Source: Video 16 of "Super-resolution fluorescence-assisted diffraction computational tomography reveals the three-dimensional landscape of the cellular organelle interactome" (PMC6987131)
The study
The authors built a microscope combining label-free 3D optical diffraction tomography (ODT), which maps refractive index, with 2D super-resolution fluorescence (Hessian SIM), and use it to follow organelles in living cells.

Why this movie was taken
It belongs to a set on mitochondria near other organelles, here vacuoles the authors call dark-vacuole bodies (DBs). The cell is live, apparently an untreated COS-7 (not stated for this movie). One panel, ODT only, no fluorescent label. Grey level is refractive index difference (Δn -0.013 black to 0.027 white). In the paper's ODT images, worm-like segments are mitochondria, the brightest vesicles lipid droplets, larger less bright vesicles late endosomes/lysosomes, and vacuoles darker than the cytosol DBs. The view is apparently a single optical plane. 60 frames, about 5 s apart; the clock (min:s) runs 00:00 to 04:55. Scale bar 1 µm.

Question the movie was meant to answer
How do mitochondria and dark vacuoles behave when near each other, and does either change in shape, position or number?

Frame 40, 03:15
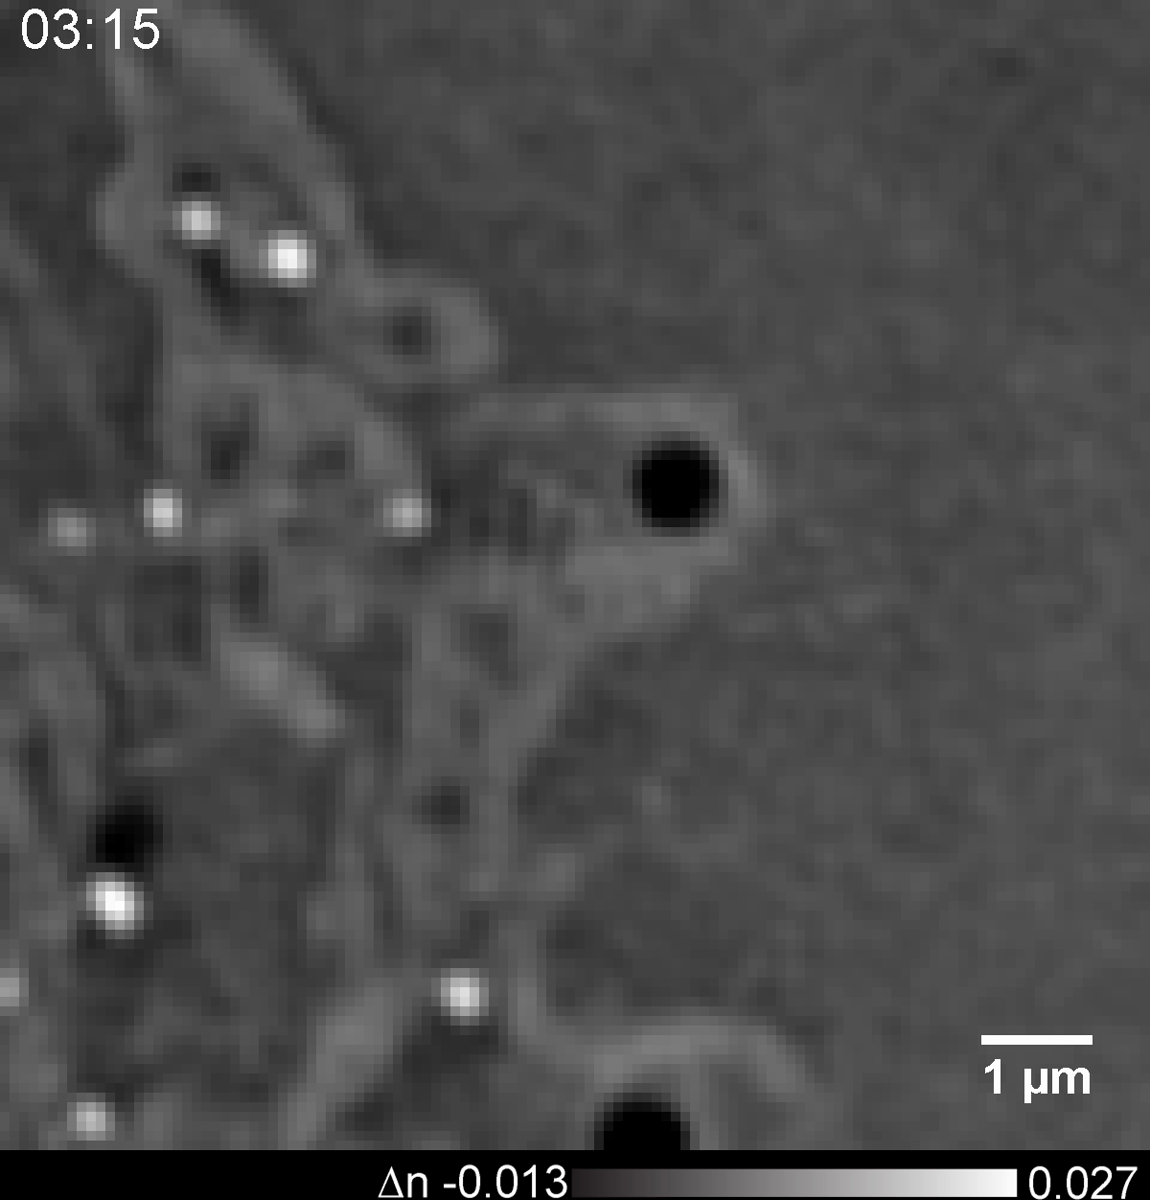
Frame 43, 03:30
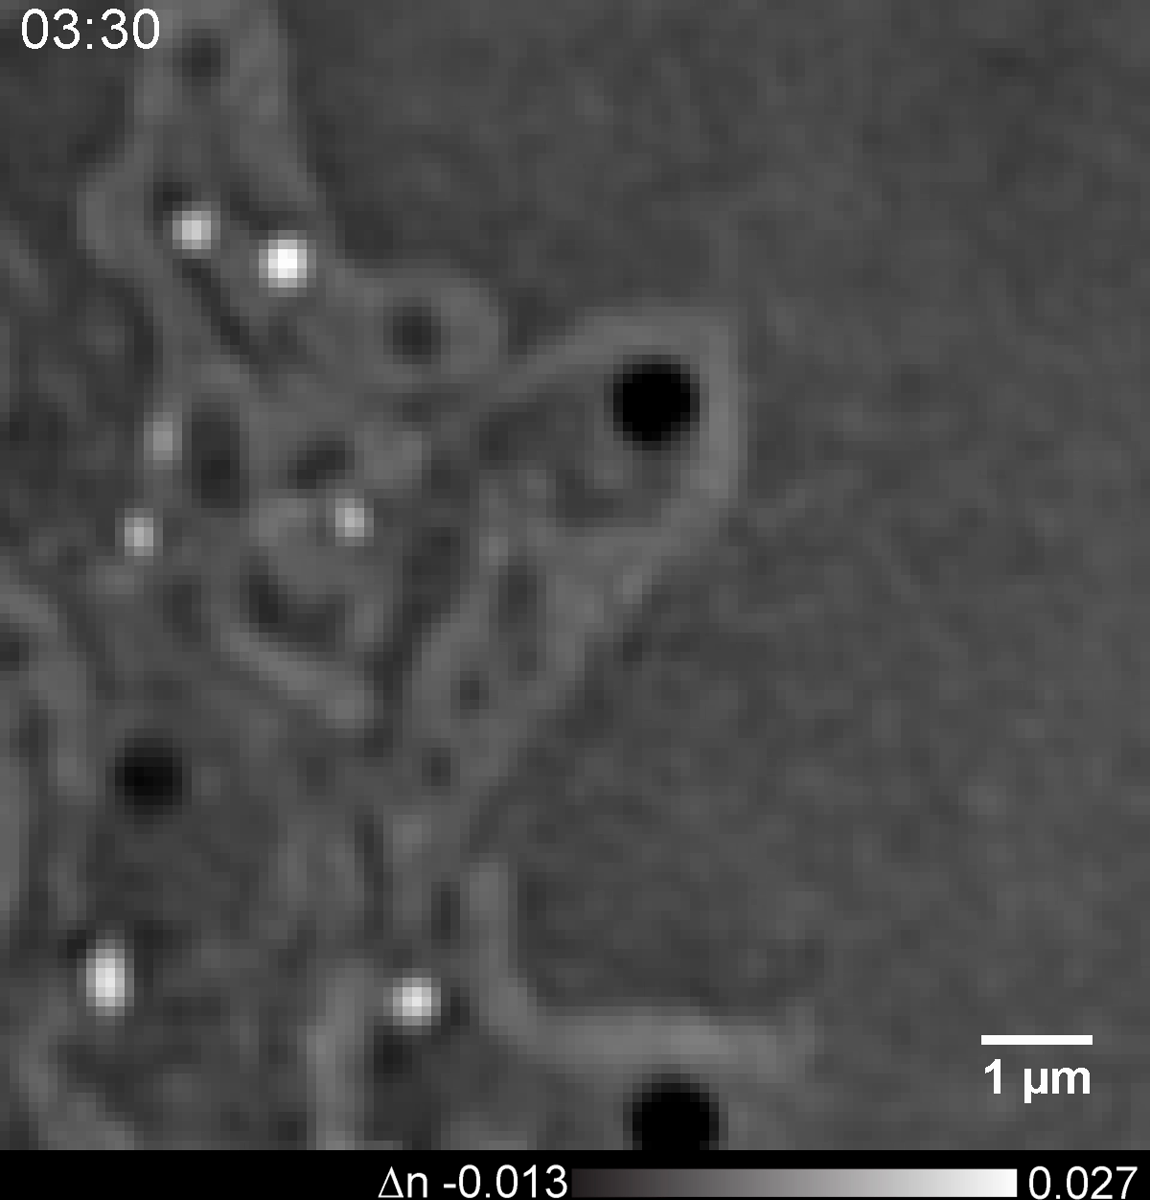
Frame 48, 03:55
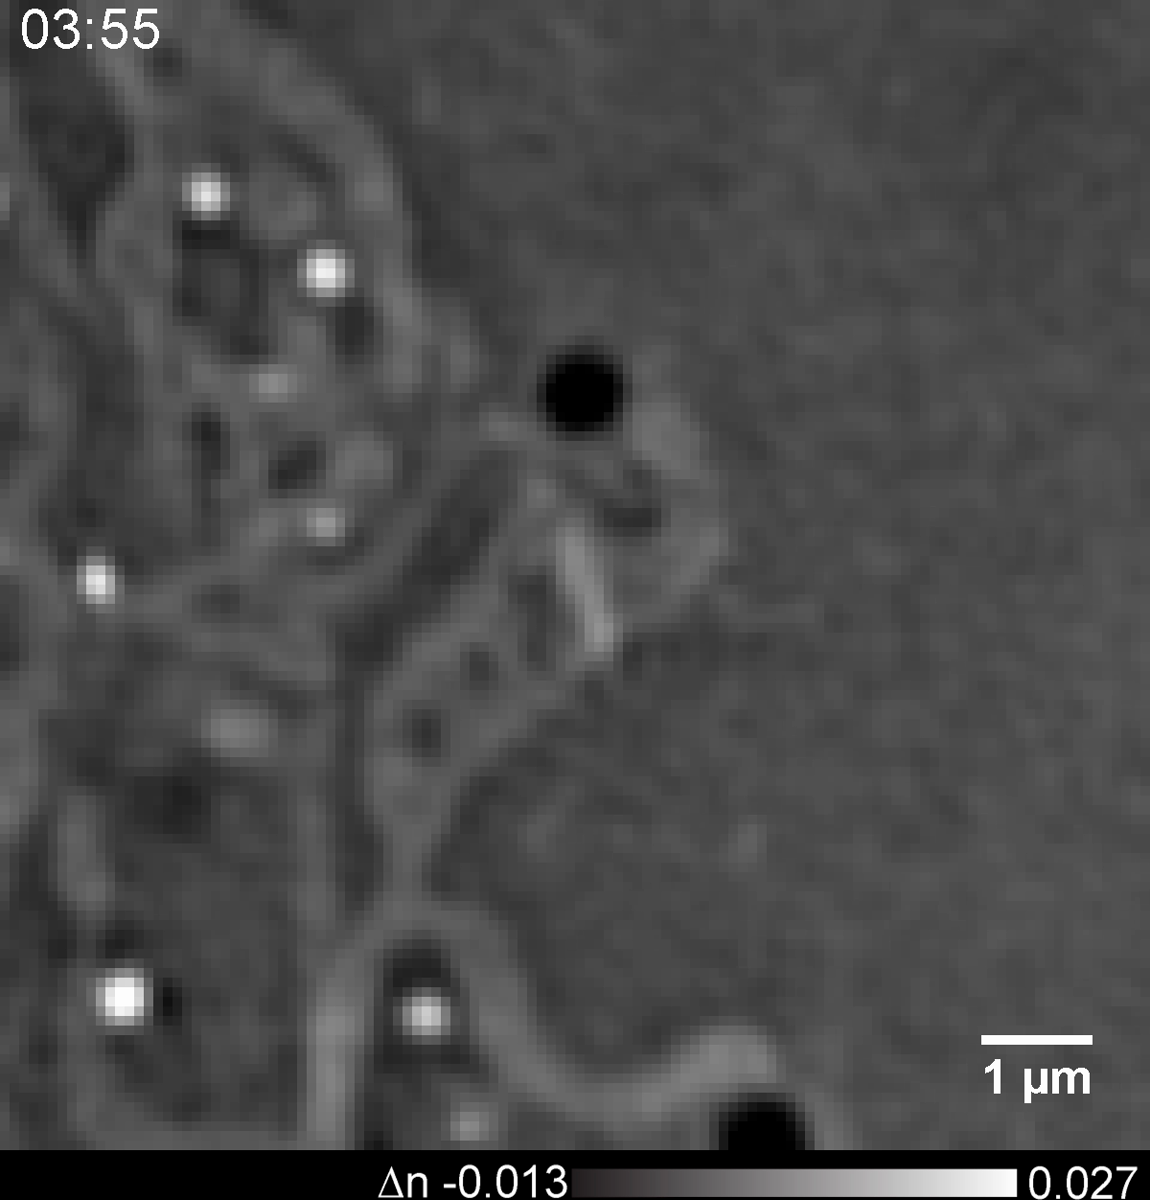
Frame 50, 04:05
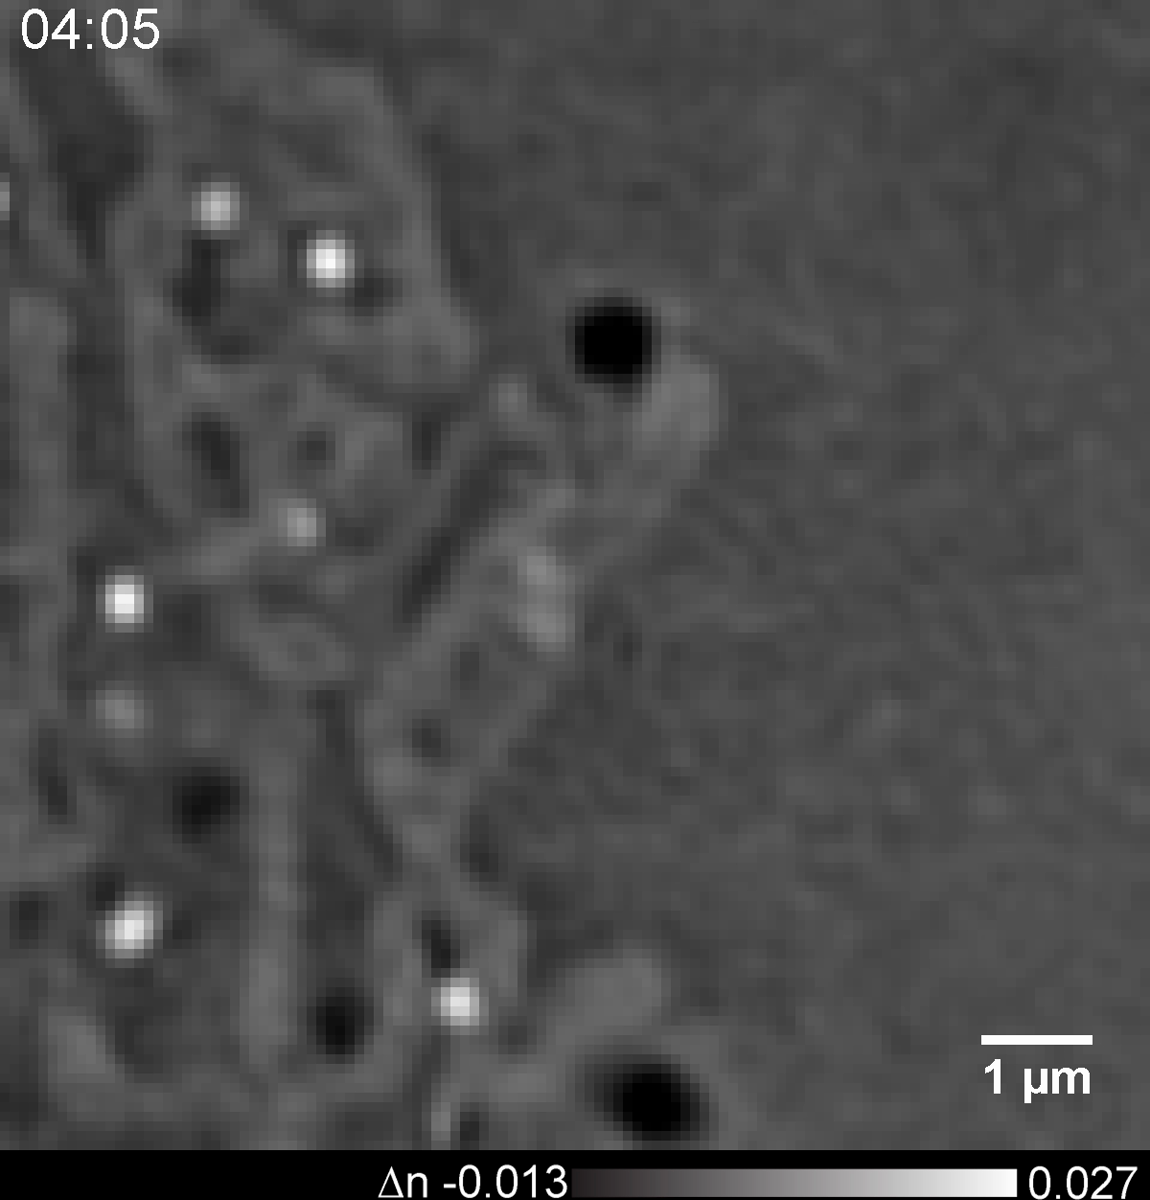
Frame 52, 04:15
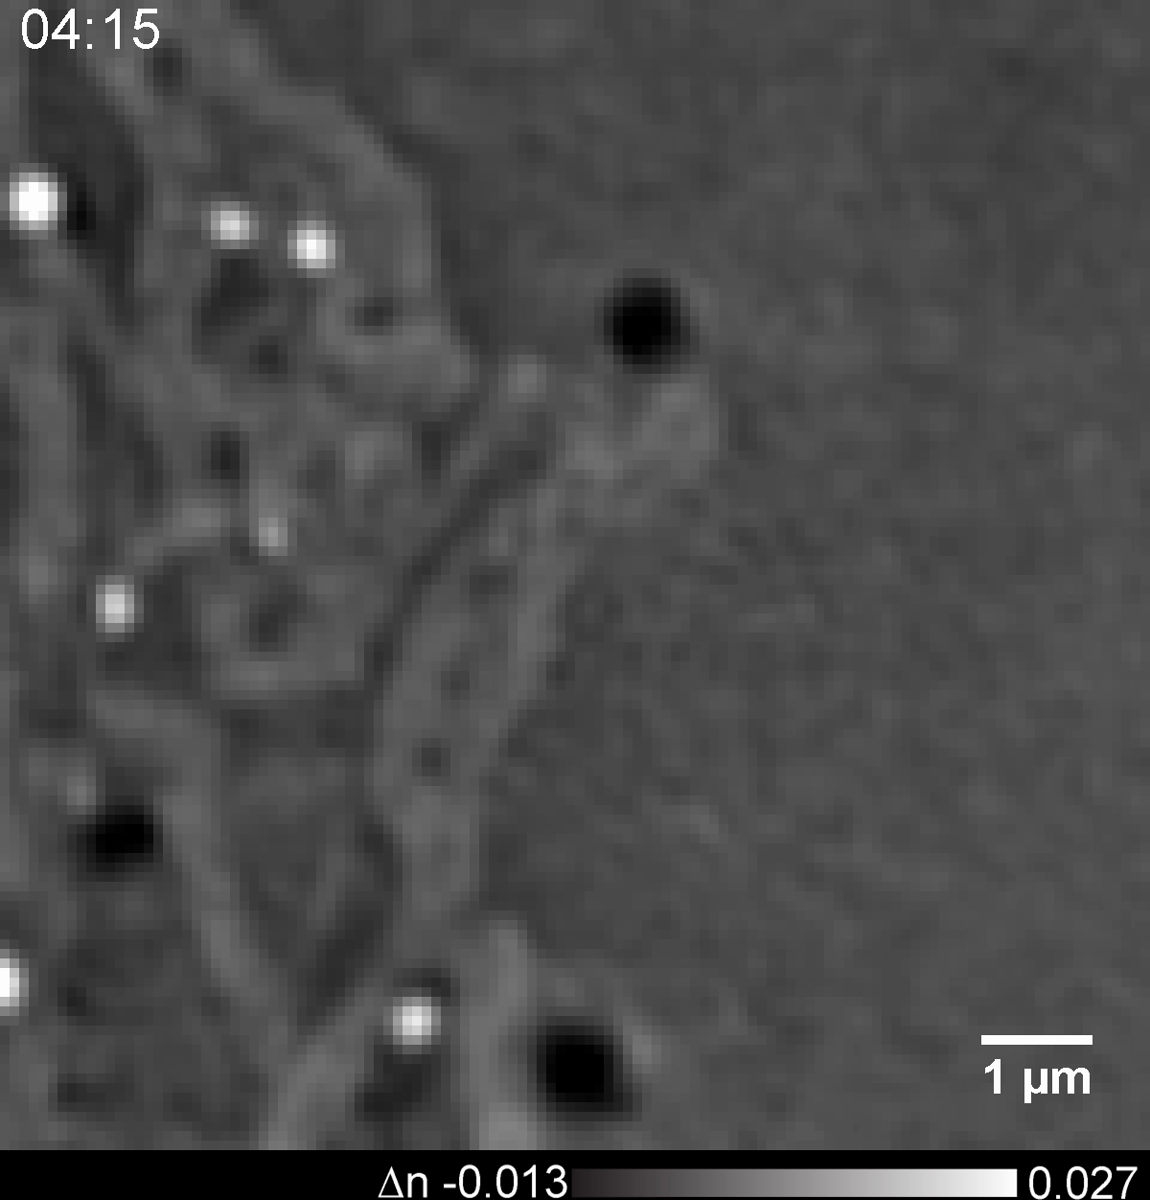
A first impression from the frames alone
A broad mitochondrial band carries a persistent row of small dark pores. From about 03:05 the lower limb is not a simple worm-like segment. It is a wide band, roughly twice a normal tubule, with two pale edges and several small dark spots along its middle. Two of the spots are about 0.7–0.8 µm apart at 03:30 and again at 04:20, and similar spots remain visible to 04:45 while the band tilts and swings. The notes do not explain this. It could be two parallel tubules zipped together at intervals with gaps of cytosol between, a perforated flattened mitochondrion, a row of tiny vacuoles, or even an ER-like sheet rather than a mitochondrion. The loop behind the vacuole closes into a club at 04:05, which would fit two limbs zipping together. The pores could also serve as landmarks to tell whether mitochondrial material moves or only the bend does. The spots are seen; every identity is inference.

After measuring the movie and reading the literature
Ladder-like mitochondrion with a lasting pair of holes
In one living cell a broad strip that is probably mitochondrion keeps two small dark holes at nearly the same distance for 100 seconds while it swings and bends, and one labelled mitochondrion in the same paper shows a hole of the same look.

The first reader's observation is real but should be narrowed. In one band of one cell, two small dark pores are present in 21 of 21 frames from 03:15 to 04:55. They stay 0.67-0.85 um apart (CV 0.056, one frame corrected by hand) while the band turns through about 30 degrees and the lower pore travels 3.8 um. None of 24 other pairs of dark spots in the same network was as steady, though a few came near, so the band is not sharply different from its surroundings. A third pore changes its distance after about 04:25, so a lasting row of three is not shown.

The band has two pale rails about 0.86 um apart. The bridge between the pores is brighter than the pores in 21 of 21 frames, yet only just above open cytosol. A ladder or thin holed plate fits; so do two tubules lying side by side and touching in places.

No label was imaged here, so identity cannot be tested in this movie. Sister movies give standards. Rails stand 12-15 grey levels above cytosol, between labelled ER (3-5) and labelled mitochondria (23-34). This is nearer the mitochondria in some respects, but the rails are clearly dimmer than the worm-like mitochondrion in the same field, which counts against. The band seems to join worm-like tubules at its base. The most useful check is one pore in the MitoTracker movie: its dark ODT spot coincides within 2 px with a hole in MitoTracker, ringed by signal. So pores of this look can be gaps in a mitochondrion. I give about 70% to mitochondrion with gaps, split evenly between one fused body and apposed tubules. Tiny vacuoles (13%) and holed ER (12%) remain; the pores are 19-26 grey levels below cytosol, which vacuoles would also give. Light-microscope rings can also be dents without a through hole.

Zipping at 04:05 cannot have made these two pores, since they are there by 03:15. What did make them is untested, as is any part played by the vacuole.

The passages read in the source do not mention pores, but Fig 4g displays bodies with several holes, unmarked, and Fig 4c describes sheet formation. Fig 5 shows loops and rings but no pore row. Ring-shaped mitochondria are well known. What is left as new is small: two pores followed as lasting landmarks in a bending limb, and one pore of this look matched to a label. ODT in several planes with a matrix label, then electron tomography, would decide.

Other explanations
Holed ER sheet or tubular matrix, about 12%: for, ER sheets have holes and the rails are dimmer than labelled mitochondria; against, tubular ER in Video 3 is fainter still and about half of 24 tracked ER nanoholes came or went in one STED video. Dense ER sheets were not available to measure. 
Tiny vacuoles in or on the band, about 13%: for, pores are 19-26 grey below open cytosol and small dark vacuoles occur nearby; against, near-fixed spacing while the band turns, and the dark trough beside the band is as low (58-63) as the pores (50-58). Not excluded. 
Dents rather than holes (within the mitochondrial reading): PMC5762872 shows light-microscope rings often lack a through hole; one plane cannot tell. 
Ringing alone, about 5%: halo deepens the pores and faint stripes appear in frames 38-40; against, pores turn and travel with the band; ringing period not measured. 
Zipping of two limbs at 04:05 as origin: not supported for A and B, which are present by 03:15; pored pieces are seen by eye as early as frames 8-22.

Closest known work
PMC6987131 (source, opened): nearest; same instrument; sheets, loops and, unremarked in Fig 4g, bodies with several holes. Left as new: following two pores over time and a label check of one such pore. 
PMC10997448 (opened by keyword): donut mitochondria as a known shape linked to stress; no row of holes in passages read. 
PMC5762872 (opened by keyword): after uncoupling, ring-like mitochondria are often indented without a through hole; same look, drug-treated cells, single cavities. 
PMC6314542 (opened by keyword): holes in ER sheets of live COS-7; same geometry, other organelle, about half transient. 
Abstract only: PMC3486901 (tip-to-side fusion shapes the network), PMC4332397 (junctions between adjacent mitochondria, lead for side-by-side tubules).

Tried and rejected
My first reading that bridges are nearly as bright as the rails was withdrawn: over 21 frames they are only +2.6 grey above cytosol. A steady row of three pores was dropped because C changes spacing. The midline kymograph is anchored on tracked A and B, so it is not independent proof. Band width failed in many frames. The blank-cytosol pair null could not be run. Fig 4g could not be matched to the video by eye. Searches for perforated mitochondria returned mostly unrelated papers, so absence in print is weak evidence.

